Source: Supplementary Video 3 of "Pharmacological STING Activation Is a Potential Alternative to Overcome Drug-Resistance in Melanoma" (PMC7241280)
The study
The authors treat cultured human melanoma cells with the BRAF inhibitors dabrafenib or vemurafenib, with the small-molecule STING agonist diABZI, or with combinations, and examine STING signalling, the antioxidant regulator NRF2, and cell proliferation, migration and viability.

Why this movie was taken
It is one of six conditions filmed (untreated, each BRAF inhibitor, diABZI, and each inhibitor plus diABZI). By file number and the supplement's list this is vemurafenib alone (methods give 31 nM); no label in the frames confirms it. C32 cells carrying a BRAF V600 mutation were seeded in an 8-well chamber slide and treated a day later. Single greyscale panel of unlabelled cells, no fluorescent marker, CellVoyager CV1000, 10X. The methods state one image every 20 min over 24 h, but the file has about 91 distinct frames, so the exact timing is unsure. No clock or scale bar.

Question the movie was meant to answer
How do the number, shape and behaviour of C32 cells change, if at all, over about a day with vemurafenib?

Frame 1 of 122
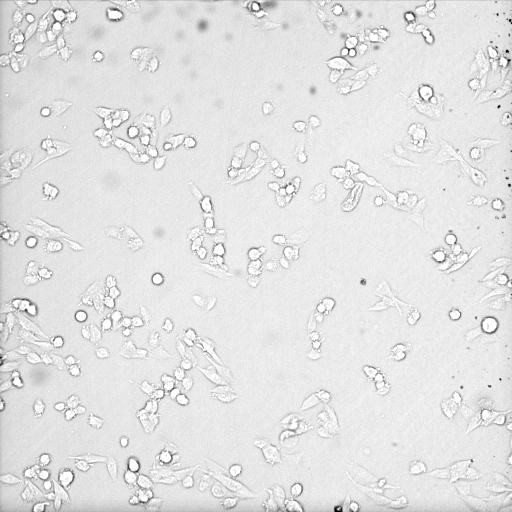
These are C32 human melanoma cells, in which mutant BRAF signals without needing growth factors. It keeps MEK and ERK active, and ERK in turn sustains cyclin D1, cell-cycle entry and part of the programme for shape and migration. Vemurafenib occupies the ATP pocket of the mutant kinase. In sensitive melanomas this is known to lower ERK output and hold cells in G1, often with flattening, and death comes later if at all. At 31 nM, the presumed dose here, inhibition may be only partial, so the movie tests whether division, spreading, movement or survival visibly change over about a day.

The population starts attached but sparse, with small islands and chains separated by bare substrate, so space is not limiting growth. Many cells have built adhesions and spread into thin spindles or polygons, some with long tapered processes. Others are compact and refractile, several of them perched on spread neighbours. Without a DNA or death marker, one frame cannot tell whether a round cell is in mitosis, poorly attached since seeding or dying; division into two daughters, respreading or blebbing would decide. The companion untreated film opens with nearly all cells spread, so these cells start less well attached. Seeding, handling or drug exposure before filming could each explain that, and one field per condition cannot choose between them.

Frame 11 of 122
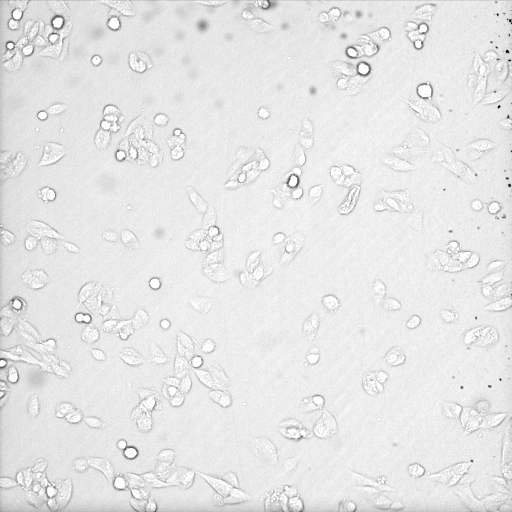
Many of the compact cells are alive and building adhesions: they flatten onto the substrate while knobbly clusters relax into smooth-edged, low islands, as in the chains at lower left. Most of this happens early in the interval, then slows. Actin-driven protrusion and new integrin contacts probably do the work. Spreading is not universal: a cell with thin processes right of centre draws them in and becomes a compact oval, beside a neighbour that was already oval, and an isolated round cell nearer the left stays round throughout, so its state remains unresolved.

At left, one round cell becomes a tight pair of smaller round cells that stay together, most simply a division whose daughters have not yet respread. That does not argue against BRAF inhibition, because cells already past the G1 checkpoint can still complete mitosis.

The early, widespread settling probably reflects recovery from handling or medium change; a small focus shift may exaggerate the flattening. Companion wells that also start with compact cells, including the one given diABZI alone, flatten over the same period, so no BRAF inhibitor is needed for it. The untreated cells are already spread at the start and settle much less.

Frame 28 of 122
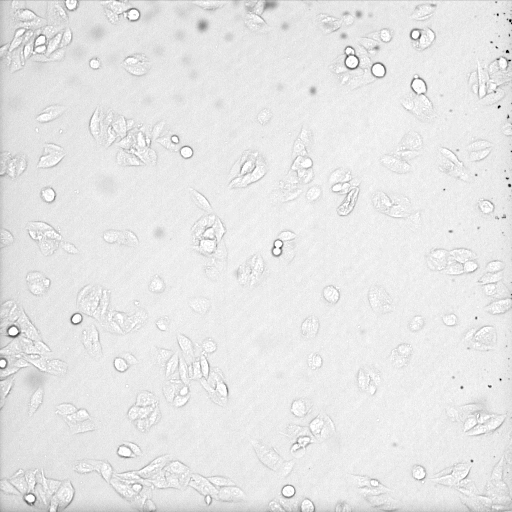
At least one C32 cell completes division during vemurafenib exposure. In the small island right of centre, a cell rounds up into a refractile sphere, holds that shape for several frames, then splits into two equal spheres still paired now. This is the expected sequence of adhesion loss, cortical actomyosin stiffening and cytokinesis. The cell was probably already past G1, or inhibition at this dose is incomplete.

Spreading remains the dominant trend. The isolated round cell at centre-left flattens, so it was alive, and the two knobbly clusters in the upper left spread into one continuous island, presumably by lamellipodial crawling. Not every round cell recovers: one perched on a spread neighbour at upper right stays refractile throughout and changes outline, with small protrusions. That is long for an ordinary mitosis and suggests poor attachment, arrest or early death, though it has not lysed.

The left-hand pair I read as a division is now doubtful: only one sphere remains, still round, without two respread daughters that I can trace.

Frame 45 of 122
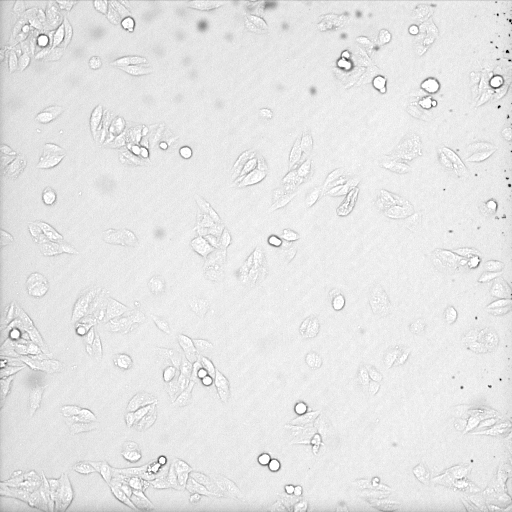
Division continues under the presumed vemurafenib treatment. Near the bottom centre, a flat C32 cell retracts, becomes a sphere, holds that shape for about 2 h and splits into two equal spheres. A cell in the lower-centre island follows the same course, while spheres at the bottom edge and in the upper-left island also resolve into pairs. These cells can still build a spindle and a cleavage furrow, but they may have passed G1 before the drug took full effect, so incomplete inhibition is not proven.

The pair near the centre stays rounded and turns on its neighbours, looking like one oval from some angles and regaining its waist from others. Two unspread daughters fit this better than furrow regression, and pairs in the untreated film do the same, so slow respreading after division is not peculiar to this well.

Other cells are probably dying. At upper right, the spread cell beneath the persistent sphere crumples into a ragged, blebbed body, and similar contraction appears in the right-hand island and lower-left chain. Near the right edge, a flat cell blebs over its whole surface, then settles within about 2 h into a smooth, dark-rimmed sphere that does not respread. Actomyosin-driven apoptotic blebbing fits this course, though no marker establishes death or its cause.

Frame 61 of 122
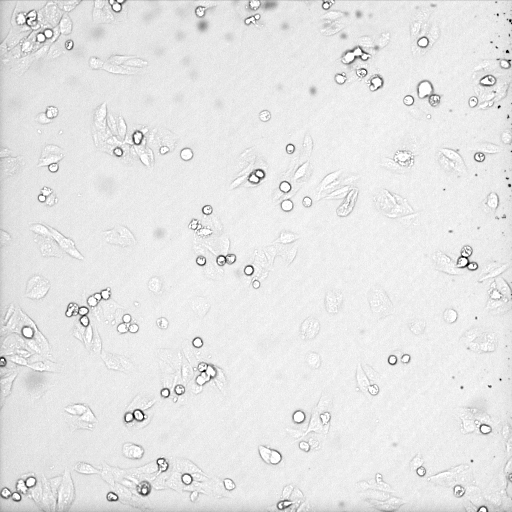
Death now overtakes division: one spread C32 cell after another pulls in, blebs violently and condenses into a small, dense, dark-rimmed sphere. In the chain right of centre, one cell blebs and collapses within a few frames, then stays round without dividing or respreading; neighbours follow later. The ragged upper-right cell also condenses and stays so, strengthening the case for its death. This sequence fits apoptosis, in which caspase-activated ROCK drives actomyosin blebbing, but no caspase or membrane marker proves it.

Asynchronous onset suggests that cells cross a death threshold individually. Over the same hours the untreated cells stay spread and divide, and so do cells given dabrafenib, another inhibitor of the same kinase. Filming alone therefore does not kill C32 cells like this, and BRAF inhibition is not an obvious cause either. Reduced ERK signalling can raise BIM and so favour mitochondrial permeabilisation, but a fault in this one well is also possible.

Many flat cells survive. The refractile pair near the centre opens into two overlapping discs and flattens, supporting a completed division with viable daughters. The pairs at the bottom edge and in the upper-left island also lose their refractile rims and spread, and one of the bottom-centre pair elongates.

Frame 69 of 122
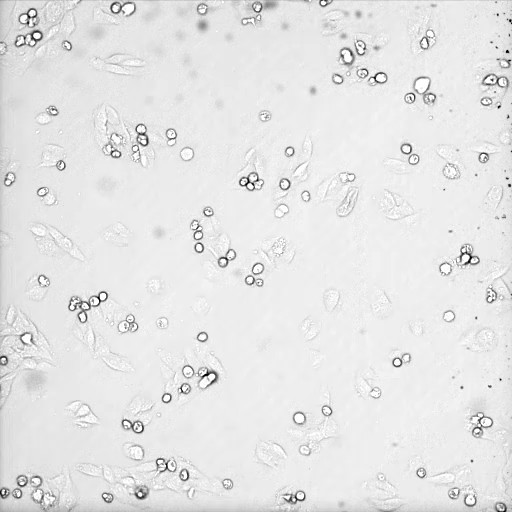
Apoptosis-like death keeps spreading cell by cell, and blebbing proves to be a brief phase. In the lower-centre island, a flat cell contracts, blebs over its whole surface, then settles into a smooth, rounded body. Blebbing probably stops as actomyosin contraction runs down. The ragged cell at upper right instead breaks into two main round bodies. Newly contracting cells nearby, beside the right-hand cluster and near the centre show that deaths remain staggered, even among neighbours, which argues against one lethal event hitting all cells at once.

Division still occurs: a smooth, pale sphere near the centre splits into two similar spheres without blebbing, most simply cytokinesis. The bottom-centre pair flattens into spread, adjoining cells, supporting a completed division with viable daughters.

Dying cells can also draw briefly into paired lobes, as one beside the curved cell does now, so a pair alone proves nothing. Smooth rounding, a clean split and respreading of the products mark the real divisions, and the earlier pairs at the bottom edge and in the upper-left island pass that test. Their neighbours contract and bleb within hours, so dividing and dying cells share the same islands.

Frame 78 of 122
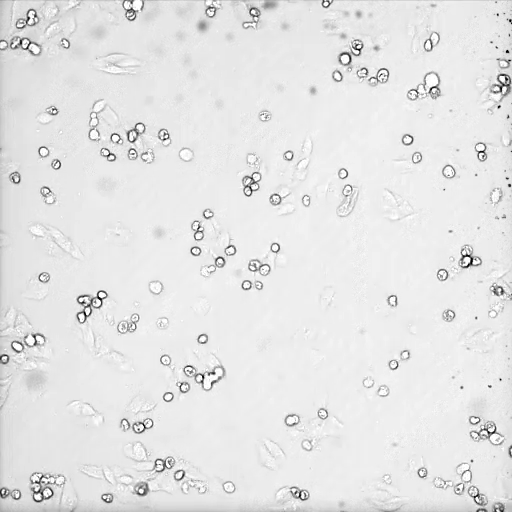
C32 cells continue to die one at a time, and the spread population shrinks quickly. Right of centre, a vigorously blebbing cell becomes a smooth sphere between neighbouring frames and stays that way. Beside the long, curved cell, a two-lobed body merges into one sphere, so paired lobes alone do not show division, and a spread neighbour then blebs and condenses. Two more flat cells near the right edge follow, one only starting to bleb now. An isolated cell to the right of centre also collapses, so contact with dying neighbours is not required. Most of the upper-left island has rounded up.

The condensed bodies remain as intact spheres, as expected in a culture without phagocytes to clear them, so counting objects would overstate survival.

Near the centre, the smooth sphere that split now appears as two flattening cells, strengthening the case for real cytokinesis. The curved cell and several flat groups persist, perhaps because their balance of pro- and anti-apoptotic BCL-2 proteins differs.

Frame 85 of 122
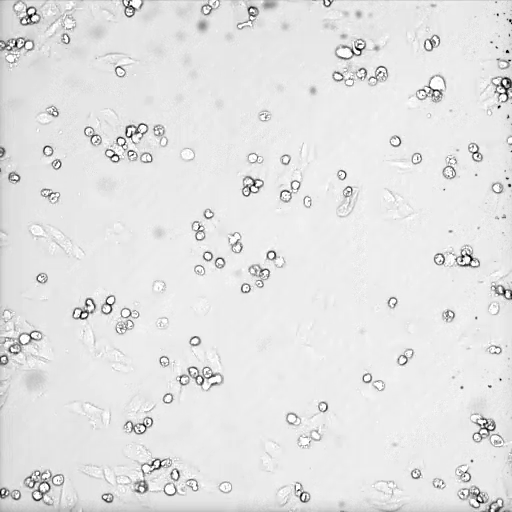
C32 death continues and now empties most of the upper-left island and the ring of cells near the centre. In that ring, the flat cell in the middle keeps its shape, then collapses abruptly into a blebbing, lobed body. Round bodies at its margin shift inward as it contracts. They were probably resting on it or tethered by retraction fibres, so their displacement is passive towing, not migration.

Blebbing lasts a variable time: one cell in the upper-left island becomes smooth by the next frame, while others bleb for several. The cell just starting to bleb at the right edge has become a smooth sphere. Fresh blebbing begins in the right-hand cluster and top-left group, so recruitment has not stopped.

No division is clear. One of two adjoining flat cells at upper left rounds without obvious blebbing, so mitosis and death both remain possible. The curved cell, its polygonal neighbours and several lower-left groups stay spread, showing persistent adhesion and uneven sensitivity to whatever is killing the others.

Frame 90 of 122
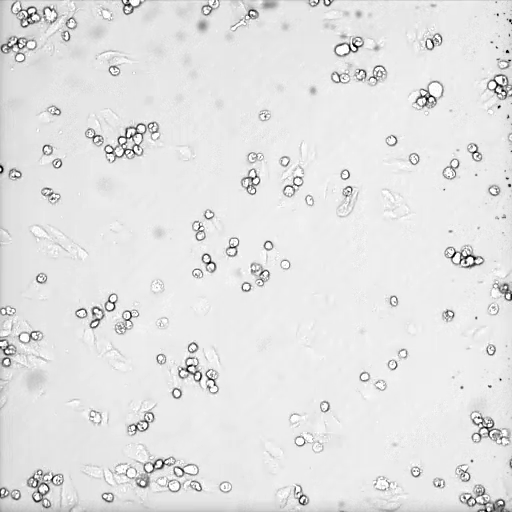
Two fates of rounded C32 cells now separate. The smooth, pale sphere just right of the upper-left island, which has been round since early in the movie, stays round, elongates, then flattens into a single thin, spread cell. It does not bleb here, so its rounding was reversible and the cell is viable. It has spent about 15 h as a sphere, far longer than the one or two hours of the divisions seen here. I see no second daughter, so a prolonged mitotic arrest ending in exit without division (slippage) is possible, as is a cell that simply attached poorly until now.

Dying cells follow the other route. The collapsed cell in the central ring becomes a smooth sphere by the next frame, whereas the blebbing cell at that ring's right edge takes several frames, and neither respreads. Flat cells near the lower left and bottom right have begun to contract and bleb, and more of the lower-centre island has rounded.

The curved cell persists, but its polygonal neighbours now have raised, irregular edges, perhaps the start of retraction. Attached survivors are still being lost, with a drug-specific cause unproven.

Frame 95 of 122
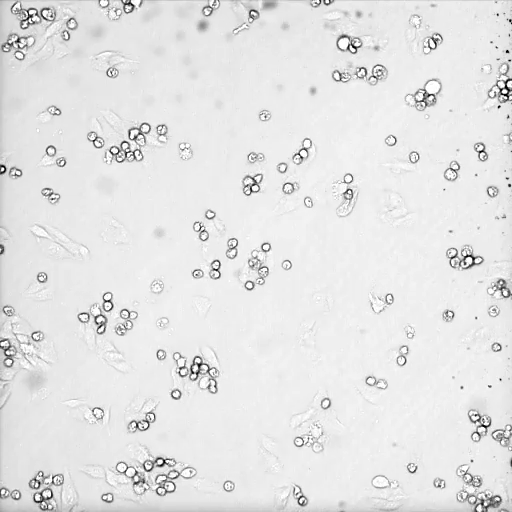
The cell beside the upper-left island that I called viable now dies. After about 15 h as a sphere and a brief respreading without a visible second daughter, it contracts within one frame, blebs for several, then breaks into lobes. Its recovery was real but lasted well under an hour. Death soon after failed or slipped mitosis is known in other cultured cells and would fit, though I cannot confirm that this rounding was mitotic; a weakly attached cell that spread only as death began is as likely.

Elsewhere, flat C32 cells keep entering the same sequence. Two contracting cells just right of centre condense into dark-rimmed spheres, and a flat cell farther right retracts into a ragged body. The blebbing cell near the bottom right becomes a large, smooth, pale oval rather than a compact sphere, perhaps swelling as its membrane fails.

The curved cell persists while a neighbour beside it starts blebbing. Its polygonal neighbours still lie flat, so the retraction I suspected is not supported; a small focus change makes flat cells more visible now. No clear division occurs.

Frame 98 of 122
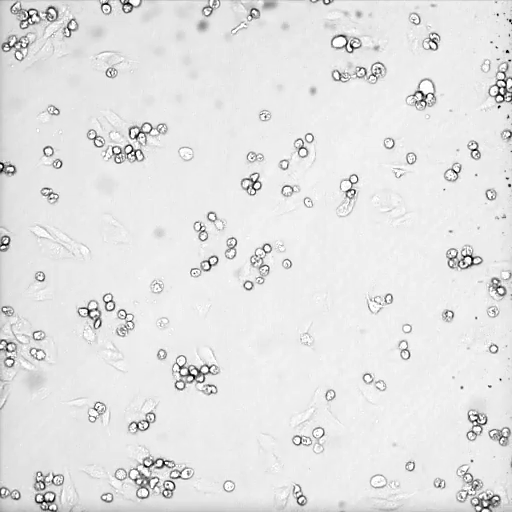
Dying C32 cells repeatedly finish blebbing as single intact spheres, while new cells start the sequence. The cell beside the upper-left island draws its lobes back into one smooth, pale sphere, so my earlier "breaks into lobes" was transient blebbing, not fragmentation. The blebbing cell touching the curved cell also becomes smooth, as do others in the left-hand island and at upper right. Retraction of blebs into one body suggests that the membrane was still continuous at that stage. The sphere's pale, enlarged look might mean swelling, but a permeability dye would be needed.

Recruitment continues: right of centre, one flat cell becomes a blebbing body still tethered by a thin retraction fibre, and another shrinks to a branched remnant, showing cortical contraction outpacing adhesion release. In the lower-left group, a spread cell contracts beside a neighbour that had already rounded and pushes out a lobe. The resulting pair is two cells dying in succession, not a division. The curved cell and its polygonal neighbours remain spread.

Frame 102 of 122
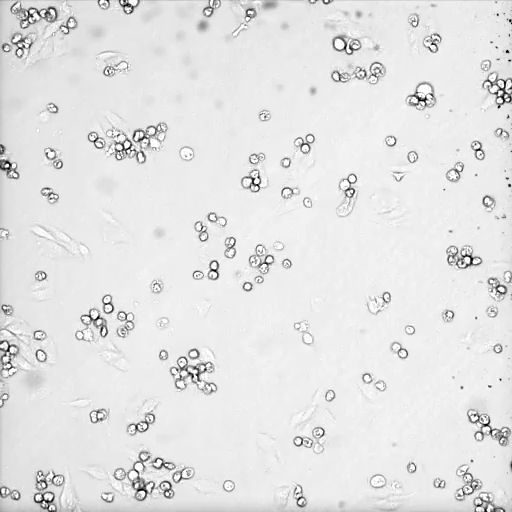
C32 cells are still being recruited into death, and some of the last flat cells now go. In the left-hand island, a granular cell that has just begun to contract rounds into a blebbing sphere that soon pushes out a large lobe. More flat cells in the upper-left island blister and round up, and the partly retracted triangular cell farther right becomes a ragged, blebbing body. Meanwhile cells that were already blebbing near the central ring become smooth.

In the lower-left group, the two neighbours that died in succession are drawn into overlapping contact but stay two separate bodies. Contraction pulls dead cells together here without fusing them. Right of centre, the body with the thin tether is now a smooth oval beside a separate blebbing one; the tether may have belonged to a second cell, so my retraction-fibre reading is uncertain. The small branched remnant neither blebs nor rounds, probably held by residual adhesions.

The curved cell, its polygonal neighbours and the left-hand spindles barely change, so sensitivity or timing still differs among cells.

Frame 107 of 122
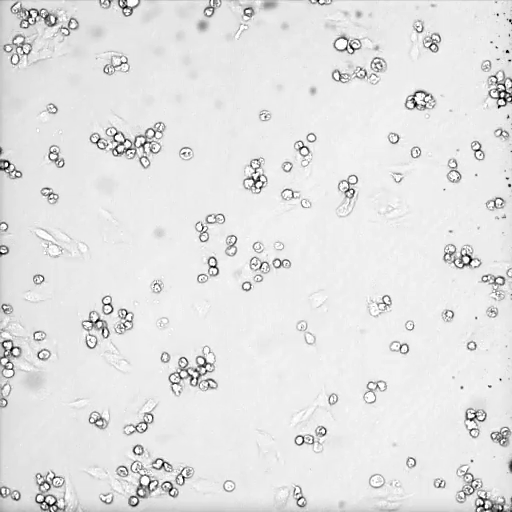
Death reaches cells that had outlasted their neighbours. Beside the left-hand spindles, a flat C32 cell keeps its outline for most of the interval, then contracts into a blebbing body, while the spindles stay attached. The last flat cell at the upper margin of the lower-centre island does the same. A late switch from spread to contracting fits all-or-none commitment, such as mitochondrial permeabilisation followed by caspase activation, but no marker tests this.

Cells that began earlier finish. In the left-hand island, the lobed cell becomes two broad lobes, then draws into one smooth oval, so its large lobe was not a division. In the lower-right pair, a newly blebbing cell also smooths.

At upper right, the large pale sphere above the right-hand cluster disappears between neighbouring frames. It is the refractile cell that had sat on its spread neighbours since the start of the movie, so it stayed round for about 20 h while they died beneath it. Rupture or sudden deflation is likely, perhaps secondary necrosis, although it may have sunk into or left the cluster.

The curved cell and its polygonal neighbours persist. No division is clear.

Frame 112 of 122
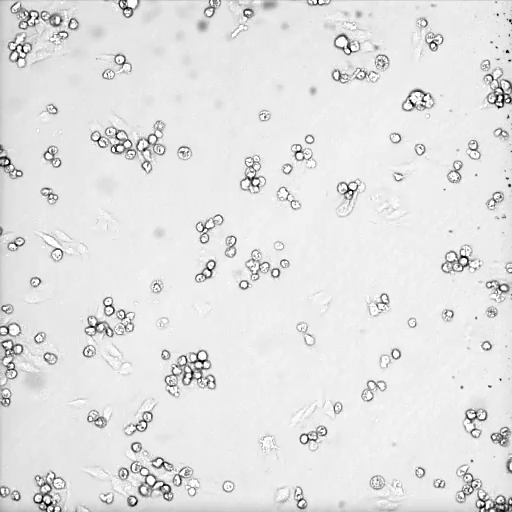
C32 cells that had stayed flat now start to die, while those already blebbing settle into rounded bodies. Near the bottom centre, one of two thin adjoining cells keeps most of its outline until late in the interval, then pulls in abruptly to a small, spiky, blebbing body with trailing processes, probably retraction fibres at adhesions not yet released. It is a daughter of the division seen there earlier. It spread beside its sister and survived about 13 h after cytokinesis, so completing mitosis gives no lasting protection. In the left-edge group a cell contracts, blebs and is a smooth sphere by the end, so execution is quick once it starts. The blebbing cell beside the left-hand spindles also becomes smooth, but the spindles remain attached.

Slower retraction appears too: the faint flat cell to the right of those spindles narrows into a branched shape without blebbing, perhaps because its adhesions outlast its contractile force. Near the bottom right, the large pale body turns granular, possibly degeneration after death.

The curved cell persists. Its polygonal neighbours look narrower and more ridged, so retraction is possible but not established. No clear division occurs.

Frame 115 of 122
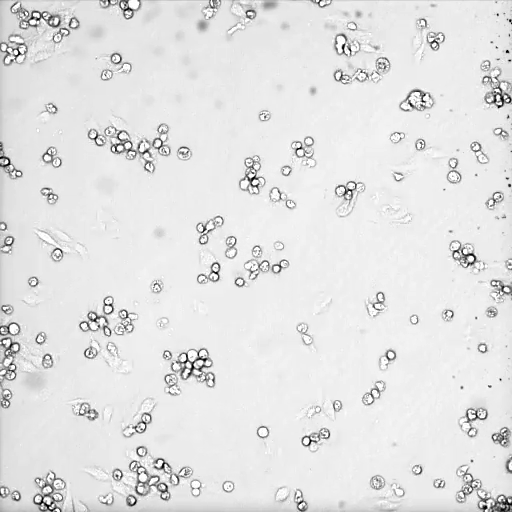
C32 cells already in the death sequence complete it quickly. The spiky cell near the bottom centre first compacts, then by the last frame is a smooth, bright sphere beside faint edges where its thin sister lay. Its remaining adhesions have probably let go while the cortex rounds up and blebbing ends. The blebbing body beside the bottom group also smooths, but its lower partner was already there, so the resulting stacked pair is not a division.

Recruitment continues in the spindles above the lower-right small cluster: one shortens, turns granular and gains a small round body at its end, either an early bleb or a displaced neighbour.

Thin spread cells now show beside the central chain and right of centre. They may be spreading, or a focus change may have revealed them, so calling flat cells nearly exhausted was premature. The curved cell and left-hand spindles persist; the polygonal neighbours narrow further, making slow retraction more likely.

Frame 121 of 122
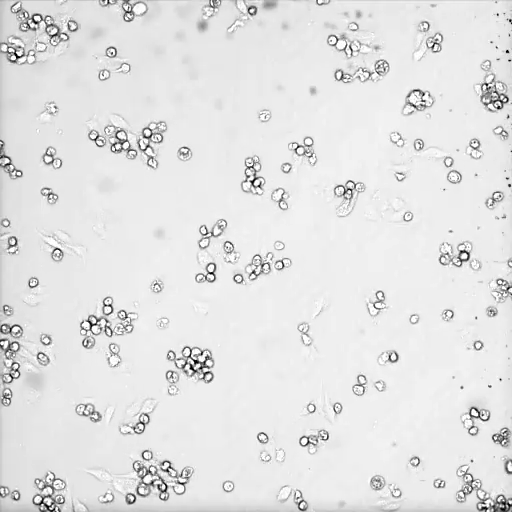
C32 death continues to the end. The flat cell below the lower-left group contracts into a lumpy body, and the granular spindle above the lower-right small cluster condenses into a small sphere, so that was an early stage of its collapse. Beside the curved cell, one of the polygonal neighbours pulls up into a compact round body while another stays thinly spread, which supports the slow retraction I suspected. The stacked pair by the bottom group merges into one sphere, again showing that lobes can mimic daughters.

Below the bottom-centre sphere, the thin sister cell seems to contract as well: a pale, granular body appears where it lay, then a second beside it. Fragmentation of the sister or collapse of another thin cell is likelier than division, since nothing rounded smoothly first.

The curved cell and left-hand spindles persist. Overall, a spreading, occasionally dividing population becomes mostly rounded and apparently dead, with a spread minority. Untreated and dabrafenib-treated cells filmed the same way remain largely spread and more crowded, so routine culture and filming do not explain this loss. It belongs to this well, whether through vemurafenib or something else that differed there.

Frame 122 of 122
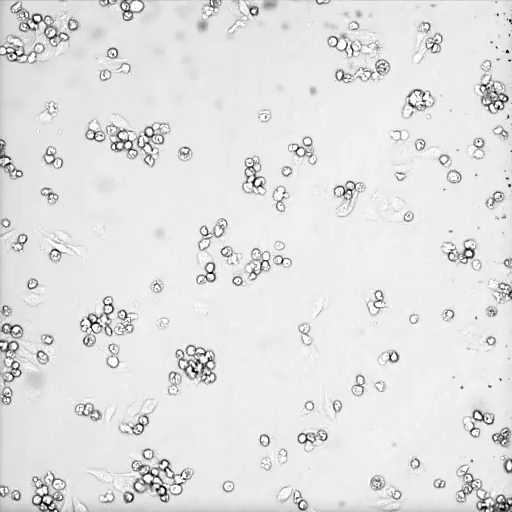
C32 cells are still completing death at the last frame, so the culture has not reached a stable endpoint. At the left margin of the upper-left island, a flat cell has pulled up into a compact, pale body, and the round bodies beside it sit closer together, probably towed by its contraction. The lumpy body below the lower-left group is now a smooth sphere, the usual end of blebbing. The two pale bodies near the bottom centre stay irregular and have not respread, so division remains unsupported there.

Some dark-rimmed spheres shift position, including one beside a very thin cell at lower right. They may be carried by spread cells or drift with the medium, so this displacement is not evidence of migration.

The curved cell and left-hand spindles remain attached. They show uneven sensitivity or delayed commitment, not established resistance to vemurafenib. The untreated field at this time is mostly spread, with paired daughters still appearing, so the contrast is strong; replicate wells and a death marker are what is missing.

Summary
C32 melanoma cells depend on mutant BRAF–MEK–ERK signalling for cell-cycle entry and partly for survival, and integrin adhesion and actomyosin set their shape. Many file frames repeat; the roughly 72 distinct images fit one every 20 min over 24 h, so frame 61 is near 12 h. From frames 1 to 28, compact cells and clusters flatten, probably mostly recovery after handling. Some cells still divide: pairs near the centre, at the bottom edge, in the upper-left island and near the bottom centre split by frame 43 and later flatten, and another splits at frame 62. Blebbing appears from about frame 37 (7 h), and death becomes prominent by frame 61 (about 12 h). Spread cells then retract, bleb briefly and become smooth spheres, one by one, including a bottom-centre daughter about 13 h after its division. Most are rounded by frame 90 (about 17 h), and recruitment continues to frame 122. The sequence resembles apoptosis, in which caspase-activated ROCK drives blebbing, but no marker confirms it. A spread minority survives, including the curved cell and left-hand spindles.

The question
The movie answers the descriptive question. Cells spread, a few divide (frames 18–62), then most retract, bleb and round up (compare frames 61, 90 and 122). Little directed migration is evident, and late shifts of round bodies look passive. Dark-rimmed area rises about sixfold from frame 28 to the end, against about twofold in the untreated film, where many of the round cells are dividing. Untreated and dabrafenib-treated fields stay mostly spread and grow more crowded, so filming and culture alone do not kill the cells. Vemurafenib is therefore a candidate cause but not a proven one. The condition is inferred from file order, each condition is one field, this well started less spread, and dabrafenib, which hits the same kinase, does not reproduce the loss. Elsewhere, 1 µM dabrafenib made most melanoma cells quiescent rather than dead [PMC7979728], and 30 µM vemurafenib gave 36% apoptosis in A375 cells at 48 h [PMC10002974], so widespread death within a day at 31 nM is unexpected. Total number was not counted, and persistent dead bodies make object counts overstate survival.

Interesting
First, cells spread well and then die in a delayed, staggered wave, while a few persist. The dabrafenib plus diABZI film shows a very similar wave starting at about the same time, although dabrafenib alone does not. This could mean slow loss of survival signalling with cell-to-cell differences in BCL-2 family proteins, or a shared fault such as dosing, solvent or well condition. The timing is well supported, the cause is not. Repeat with blinded replicate wells and solvent controls, add a caspase inhibitor, and image ERK and caspase reporters together.

Second, blebs are usually drawn back into one intact sphere rather than shed as fragments. This could mean that contractility fades before the cell breaks up, or that death is not classical apoptosis. I am fairly sure of the shape change, unsure of the mechanism. ROCK inhibition, annexin V and a permeability dye would help.

Third, a cell beside the upper-left island stays round for about 15 h (frames 11–86), respreads without a visible second daughter (frame 90), then blebs by frame 91. Mitotic arrest, slippage and death is possible, but so is poor attachment, and this is one cell. Rounding before the splits seen here lasts about 1–2 h, perhaps slightly longer than in untreated cells. Label histone H2B and tubulin, and track cells at shorter intervals.

